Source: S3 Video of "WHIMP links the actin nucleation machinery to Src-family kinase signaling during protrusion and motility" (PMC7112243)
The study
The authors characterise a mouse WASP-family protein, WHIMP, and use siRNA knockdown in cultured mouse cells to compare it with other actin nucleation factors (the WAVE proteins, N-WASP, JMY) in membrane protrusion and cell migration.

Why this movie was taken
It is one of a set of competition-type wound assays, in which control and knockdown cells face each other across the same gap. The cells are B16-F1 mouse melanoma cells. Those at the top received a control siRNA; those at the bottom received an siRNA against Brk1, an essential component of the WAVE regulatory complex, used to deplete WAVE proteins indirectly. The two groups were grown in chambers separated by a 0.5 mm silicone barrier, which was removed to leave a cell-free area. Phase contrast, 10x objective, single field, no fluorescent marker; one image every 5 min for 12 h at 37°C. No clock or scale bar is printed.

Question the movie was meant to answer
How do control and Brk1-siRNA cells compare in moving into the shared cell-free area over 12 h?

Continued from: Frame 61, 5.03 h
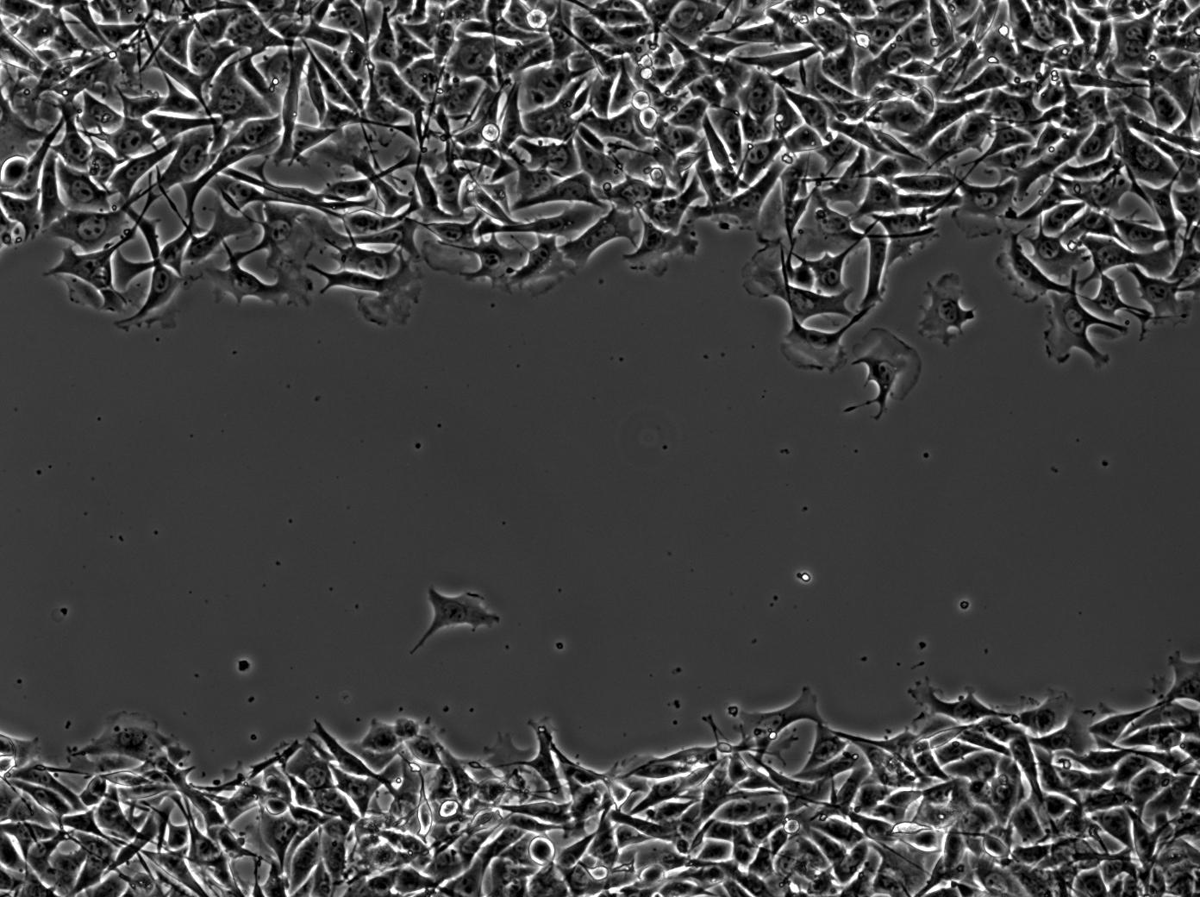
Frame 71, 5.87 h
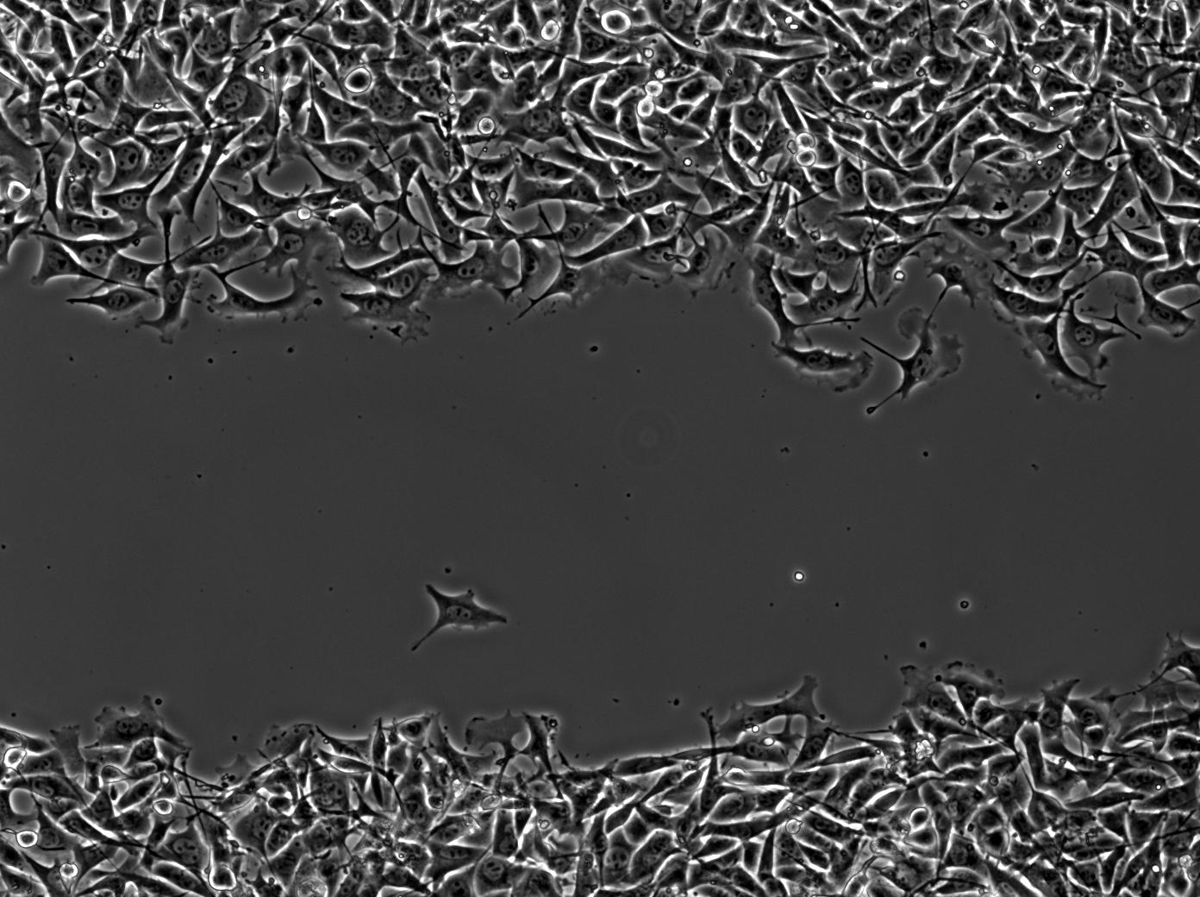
The control sheet advances mainly by filling in behind its leaders. A recess beside the leading group gains roughly 40 µm as an edge cell spreads a broad fan, and cells near the far right push forward another 25-30 µm, while much of the left margin barely gains.

The foremost control cell still travels mostly sideways. The tip of one long process is drawn in a little until about 5.5 h, then stays fixed as the body moves away, so its rear adhesions probably hold while protrusion pulls elsewhere. The compact cell behind it turns round: its sheet shifts to the side facing its own margin by about 5.3 h, a tail forms toward the gap, and the body then retreats some 25-30 µm and rejoins the margin. That order suggests it repolarised rather than being passively pulled back. Its follower elongates along the gap, its fan now concentrated at one end.

Brk1-siRNA cells spread somewhat more: thin sheets widen at several points, and part of the right-hand front gains about 20 µm. Residual WAVE or another nucleator could support this. Much of that margin remains in place. The stray becomes more pointed without moving.

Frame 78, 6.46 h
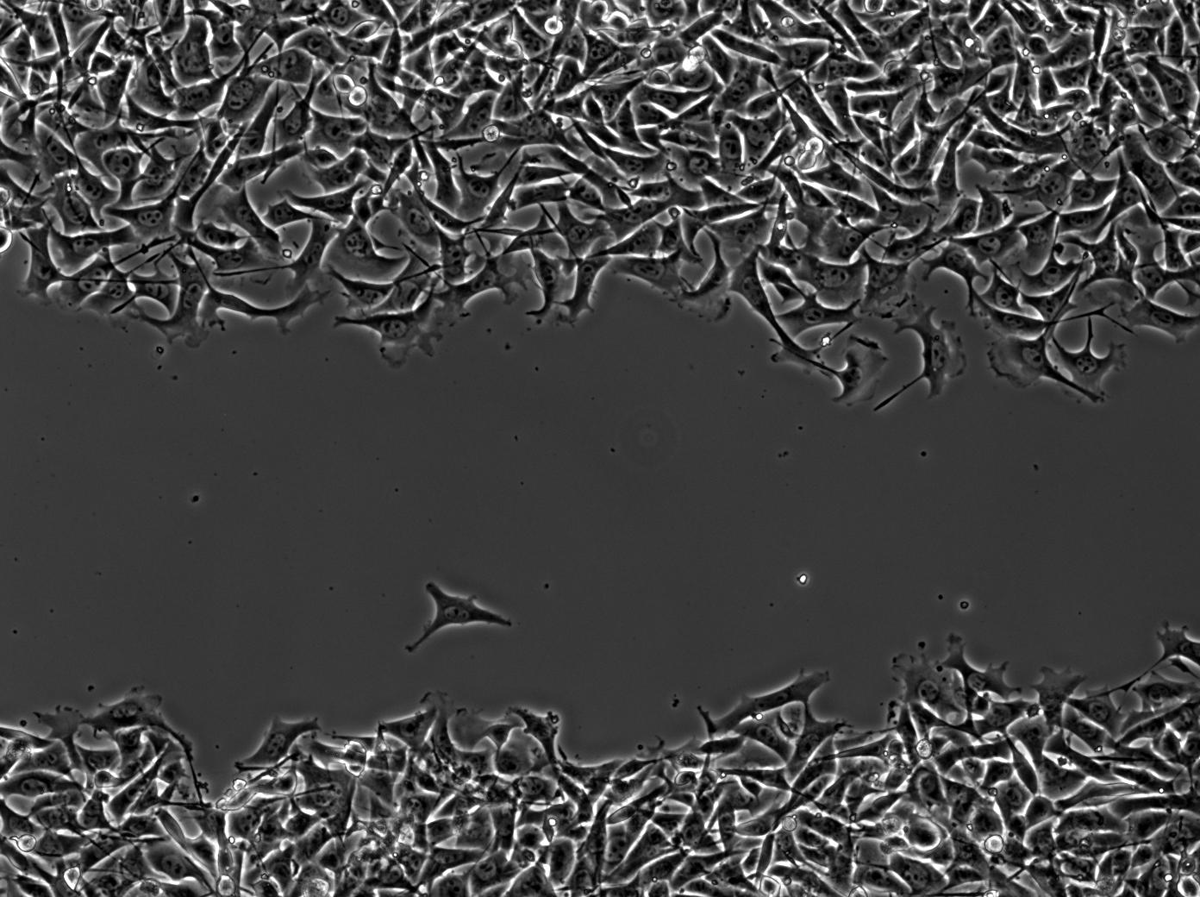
Control cells are still protruding strongly, but at the gap's front they mostly reshape rather than advance. The foremost cell loses one of its two long processes between about 6.0 and 6.2 h, becoming a crescent with a broad fan opposite its remaining tail. That tail's tip has barely moved since about 5.5 h, so rear adhesion still probably holds the cell back. Its elongated neighbour's fan shrinks by about 6.0 h, then re-forms, and the body follows some 25 µm, mostly sideways. This suggests renewed local Rac-driven actin assembly rather than permanent loss of polarity. Net gain is clearer left of the middle of the margin, where edge cells move forward roughly 20-25 µm.

Brk1-siRNA cells make modest gains too: one moves into a recess at the left, and a lobe at the right reaches out about 20 µm. Some protrusion is therefore becoming body movement, perhaps through residual WAVE or another nucleator, though most of that margin barely shifts. The stray keeps three thin arms and no broad fan, consistent with its failure to travel.

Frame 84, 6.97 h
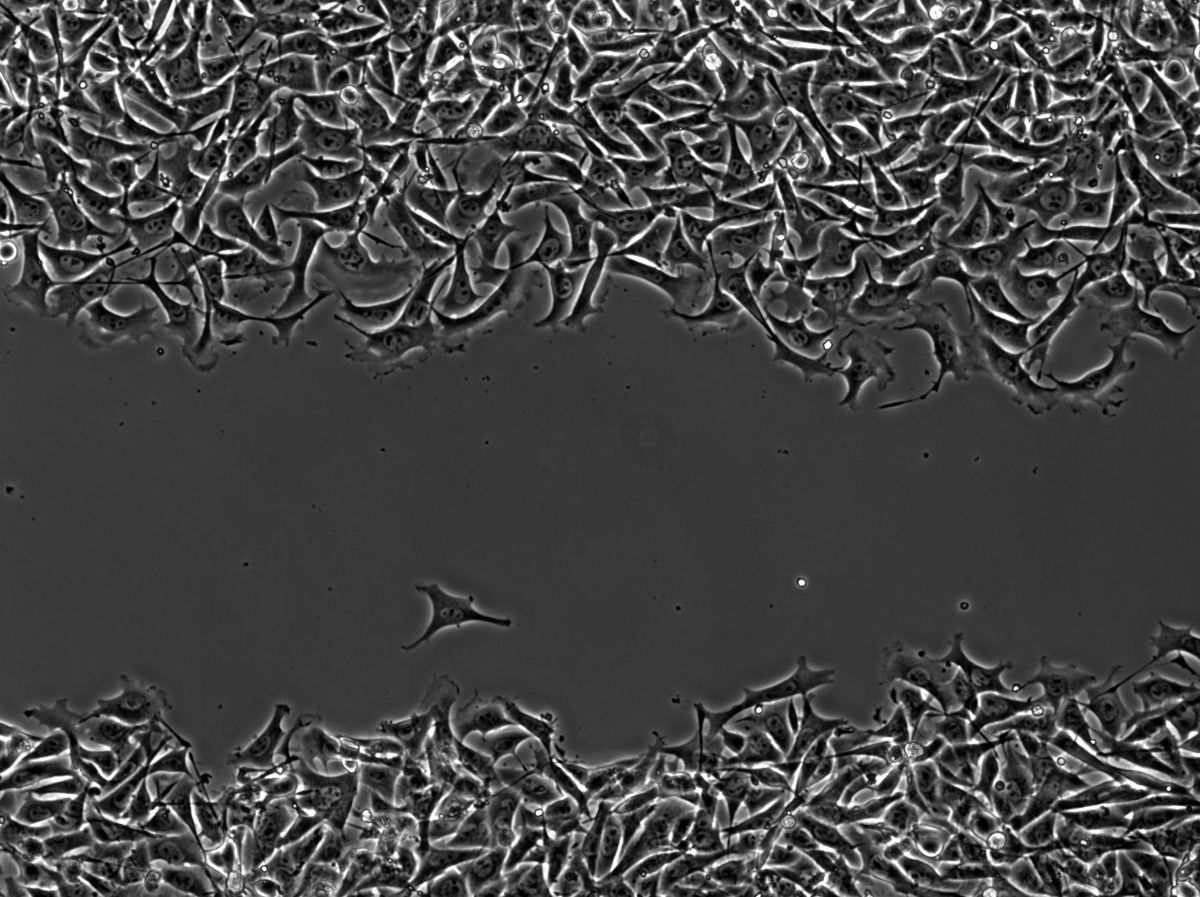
Control cells regain forward ground as several edge cells concentrate protrusion on the gap-facing side. The clearest is a cell near the far right. It still trails two thin processes toward its own sheet, but these merge and withdraw by about 6.8 h, while the gap-facing fan widens and its rim gains roughly 30 µm. It then stretches into a crescent, with a neighbour's fan spreading alongside. Release of rear attachments probably helped, though stronger Rac-driven actin assembly at the front could also have pulled them free. Left of the middle, broad new fans carry parts of the margin forward by about 20-35 µm.

The foremost control cell instead leans back toward its sheet and touches it. Its tail tip stays fixed while the tail thins and kinks, so its rear now faces the gap.

Brk1-siRNA edge cells reshape small fans but gain only about 10-15 µm in places, showing that protrusion continues with little net advance. The stray barely changes.

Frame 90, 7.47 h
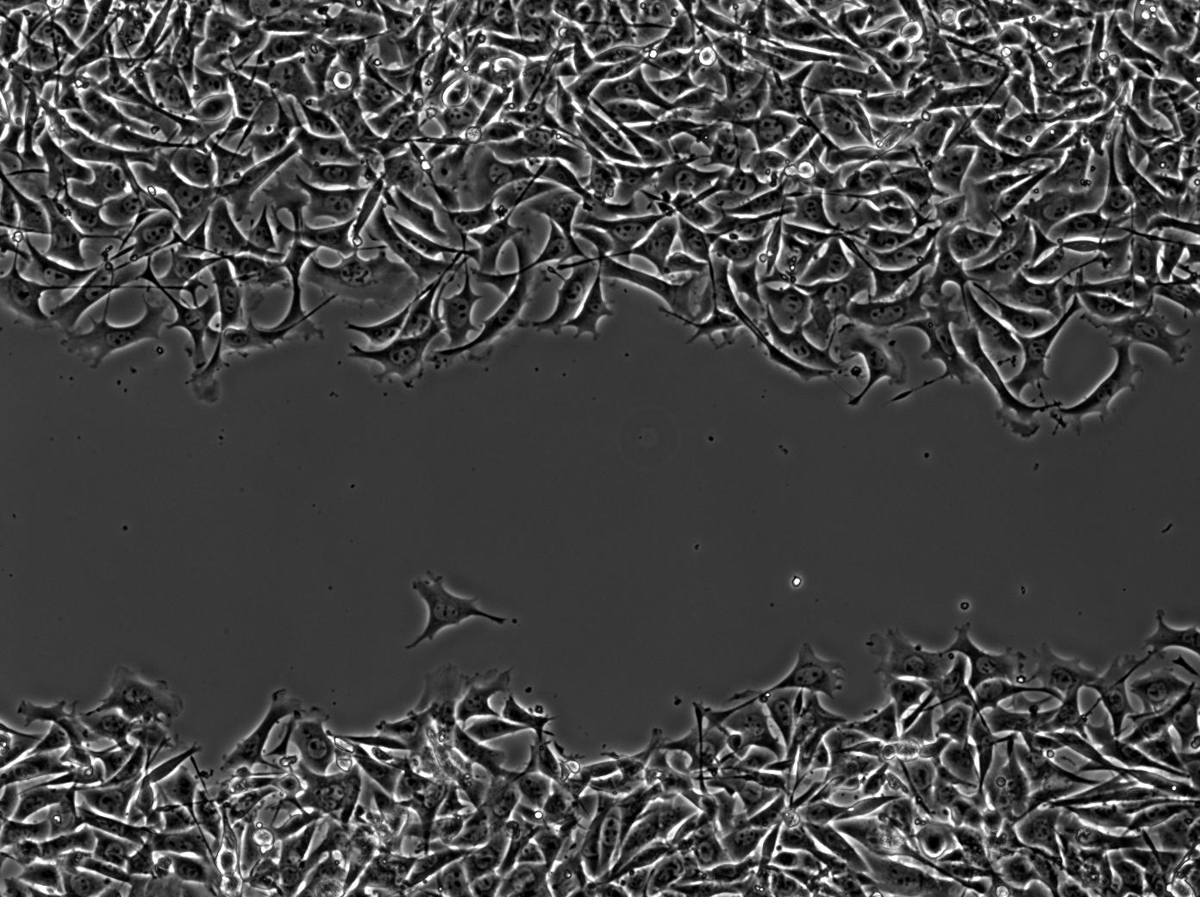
Control cells gain ground by repeatedly collapsing and rebuilding their fronts. In a slender edge cell left of the middle, the fan narrows to a spiky tip by about 7.1-7.2 h. The tip edges outward, then spreads into a rounded fan by 7.5 h, roughly 25 µm farther out. Losing the broad sheet therefore did not end its advance; renewed Rac-WAVE-Arp2/3 assembly at the old tip would explain this. Its neighbour moves about 20 µm as a crescent, and the space behind it widens, fitting continued traction with few tight junctions.

Near the far right, one elongated control cell extends a fan about 20 µm, while the crescent beside it thins and loses most of its sheet; the two now meet at their thin tips. The foremost cell's tail tip finally shifts some 15 µm toward the body, suggesting its rear adhesions are starting to yield.

Brk1-siRNA cells gain only about 10-15 µm locally. One stretched right-hand edge cell becomes compact with a broader fan, so it can still repolarise. The stray barely moves.

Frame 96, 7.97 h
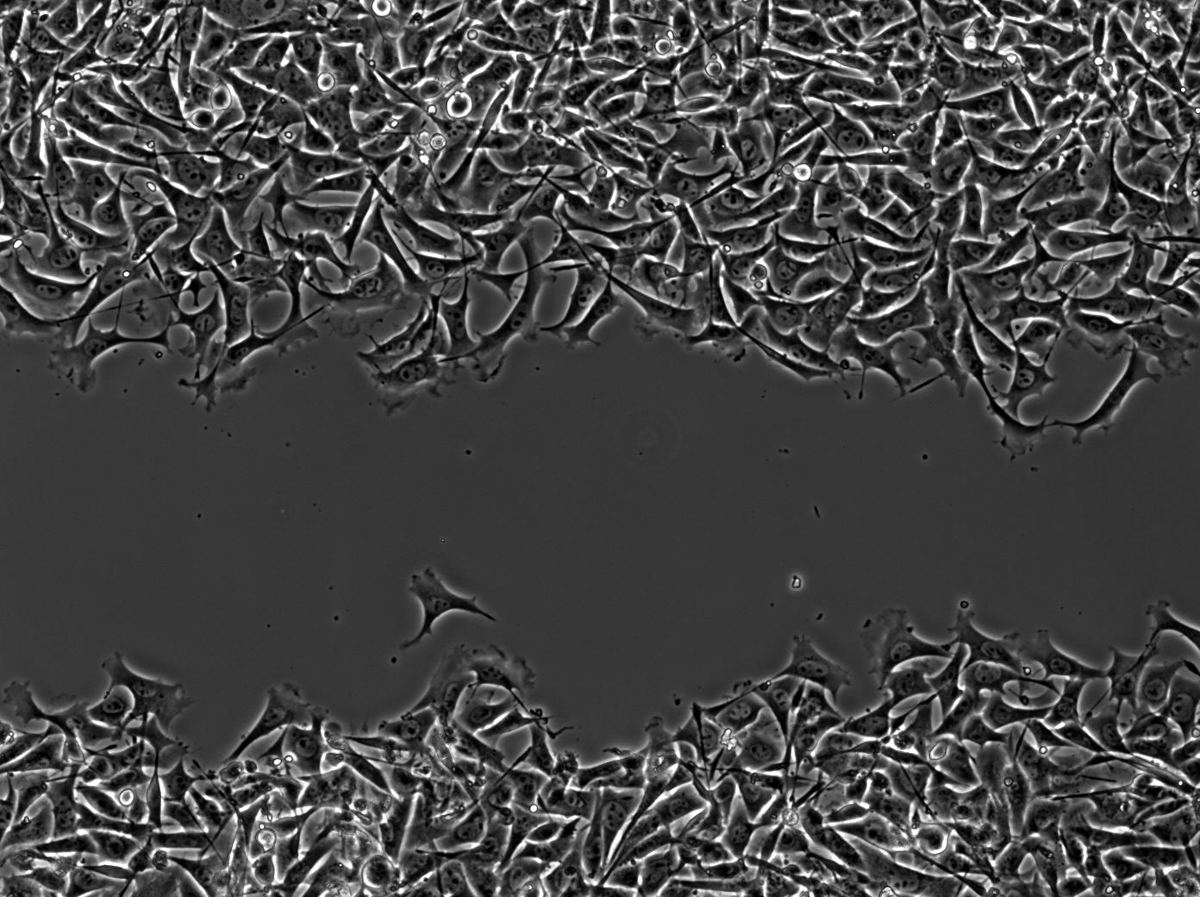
Brk1-siRNA cells now build broader sheets and, on average, advance almost as much as controls. Two edge cells left of the middle of their margin spread side by side into wide fans, gaining roughly 15-20 µm, and a right-hand fan advances about 20 µm. Spaces open behind some of them, so bodies are being drawn forward too. Averaged along each margin, the half-hour gain is about 8 µm for Brk1 siRNA and 10 µm for control. Residual or recovering WAVE, or another nucleator, could support this; phase contrast cannot distinguish them. The deficit therefore looks less like a block on lamellipodia than fewer or later productive ones, as much of this margin still lags.

Control cells advance unevenly. Near the far right, the elongated cell gains some 15 µm while its fan rounds up and then becomes ragged; its thin tip stays joined to the crescent beside it, and a follower moves into the bay behind them. The slender cell's rebuilt fan collapses again to spikes with little gain, while a neighbouring group's fan extends about 20 µm. The former foremost cell stays at its margin.

The stray retracts one arm without travelling.

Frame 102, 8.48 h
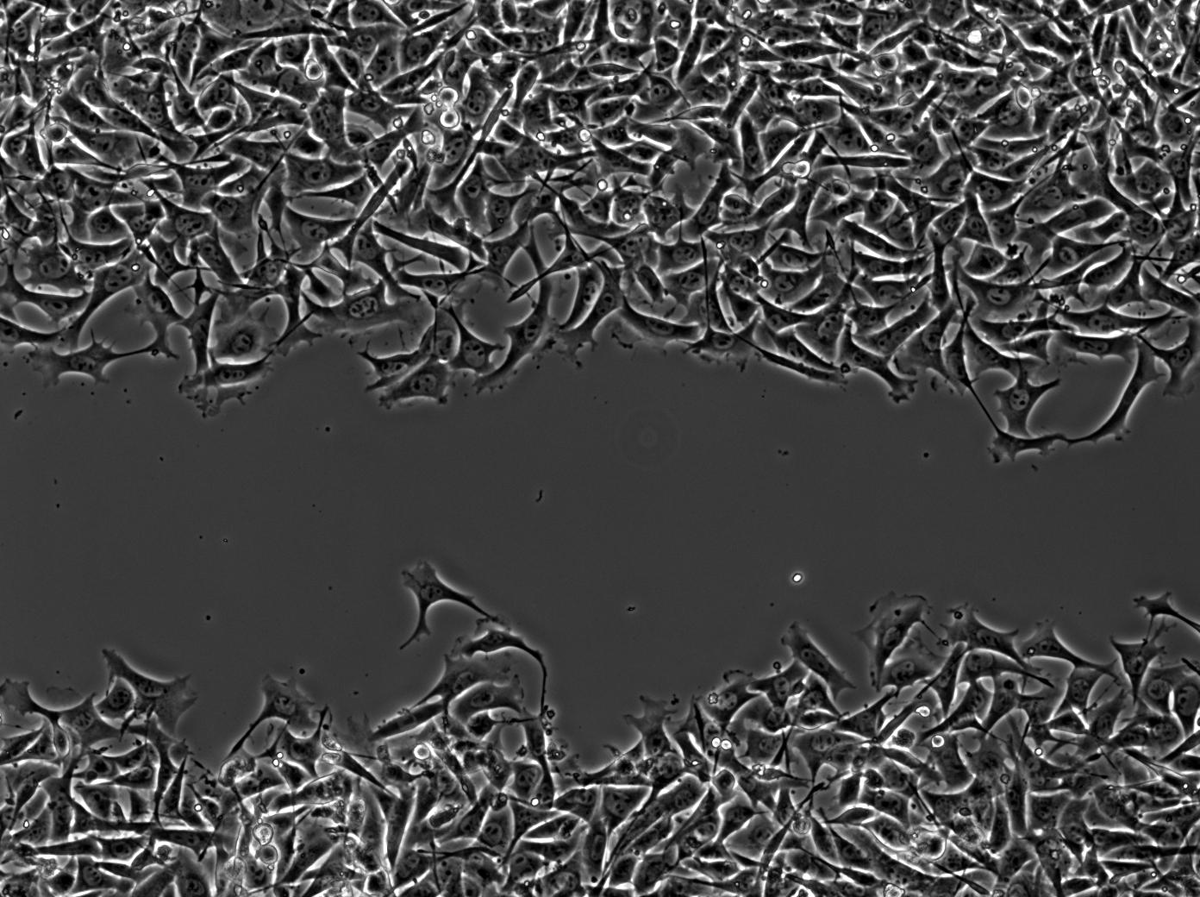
A Brk1-siRNA cell now converts spreading into movement. Of the two neighbours that had fanned out left of the middle, the right-hand one pulls its sheet into a narrow crescent and moves its body outward, its rim gaining roughly 20-30 µm and reaching an arm of the stray. Its long tail remains anchored at the margin, so traction at the front is outpacing rear release. Residual or recovering WAVE, or another nucleator, could power this. Elsewhere, a right-hand fan gains about 10-15 µm while much of the margin moves less.

Control cells mainly fill space behind their front. On the left, a follower spreads into an opening by about 8.3 h; the edge cell ahead turns along the margin, briefly spreads a fan, then loses much of it with little net gain. Near the far right, the two outermost cells stay linked end to end, apart from a thinning at about 8.1 h, and their sheets shrink, stalling advance, while a follower closes in behind. Contact inhibition might contribute, but these tips had been touching for some time while one cell still advanced, and one fan was already fading.

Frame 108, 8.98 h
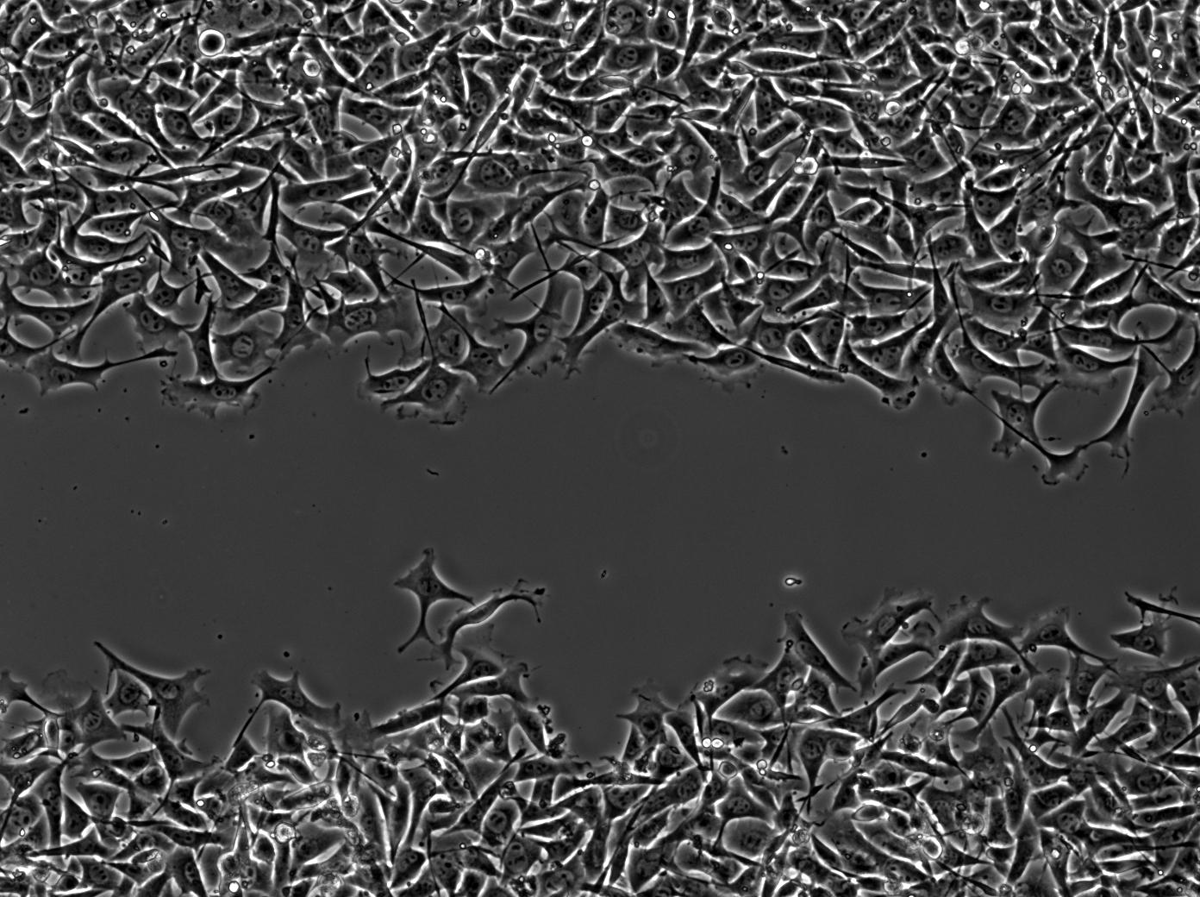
A Brk1-siRNA cell completes rear release, the step that had been holding it at its margin. The long tail of the cell beside the stray comes free by about 8.6 h, then shortens and swings outward. A small sheet spreads from the same end at about 8.6-8.9 h and breaks up into spikes, and the cell ends stretched in the gap with a forked tip where its rear had been. Myosin contraction acting on weakened adhesions would explain the release. That tip may become a new front, but the body has moved only some 20-25 µm, so release mostly turned the cell. Behind it, followers spread into the vacated edge. At the far right, another Brk1-siRNA edge cell separates from its sheet by about 8.7-9.0 h and follows a leader, with open substrate behind it. Other fans there mostly reshape, gaining about 10-15 µm at best.

Control cells rebuild stalled fronts. On the left, the edge cell's narrow lobe widens into a broad fan along the margin, with little forward gain. Near the far right, the end-to-end pair resumes protrusion by about 8.8-8.9 h: one cell's fan gains roughly 20-25 µm, and its partner sends a new arm into the gap. Contact therefore imposed at most a temporary pause. The stray edges out only about 10-15 µm.

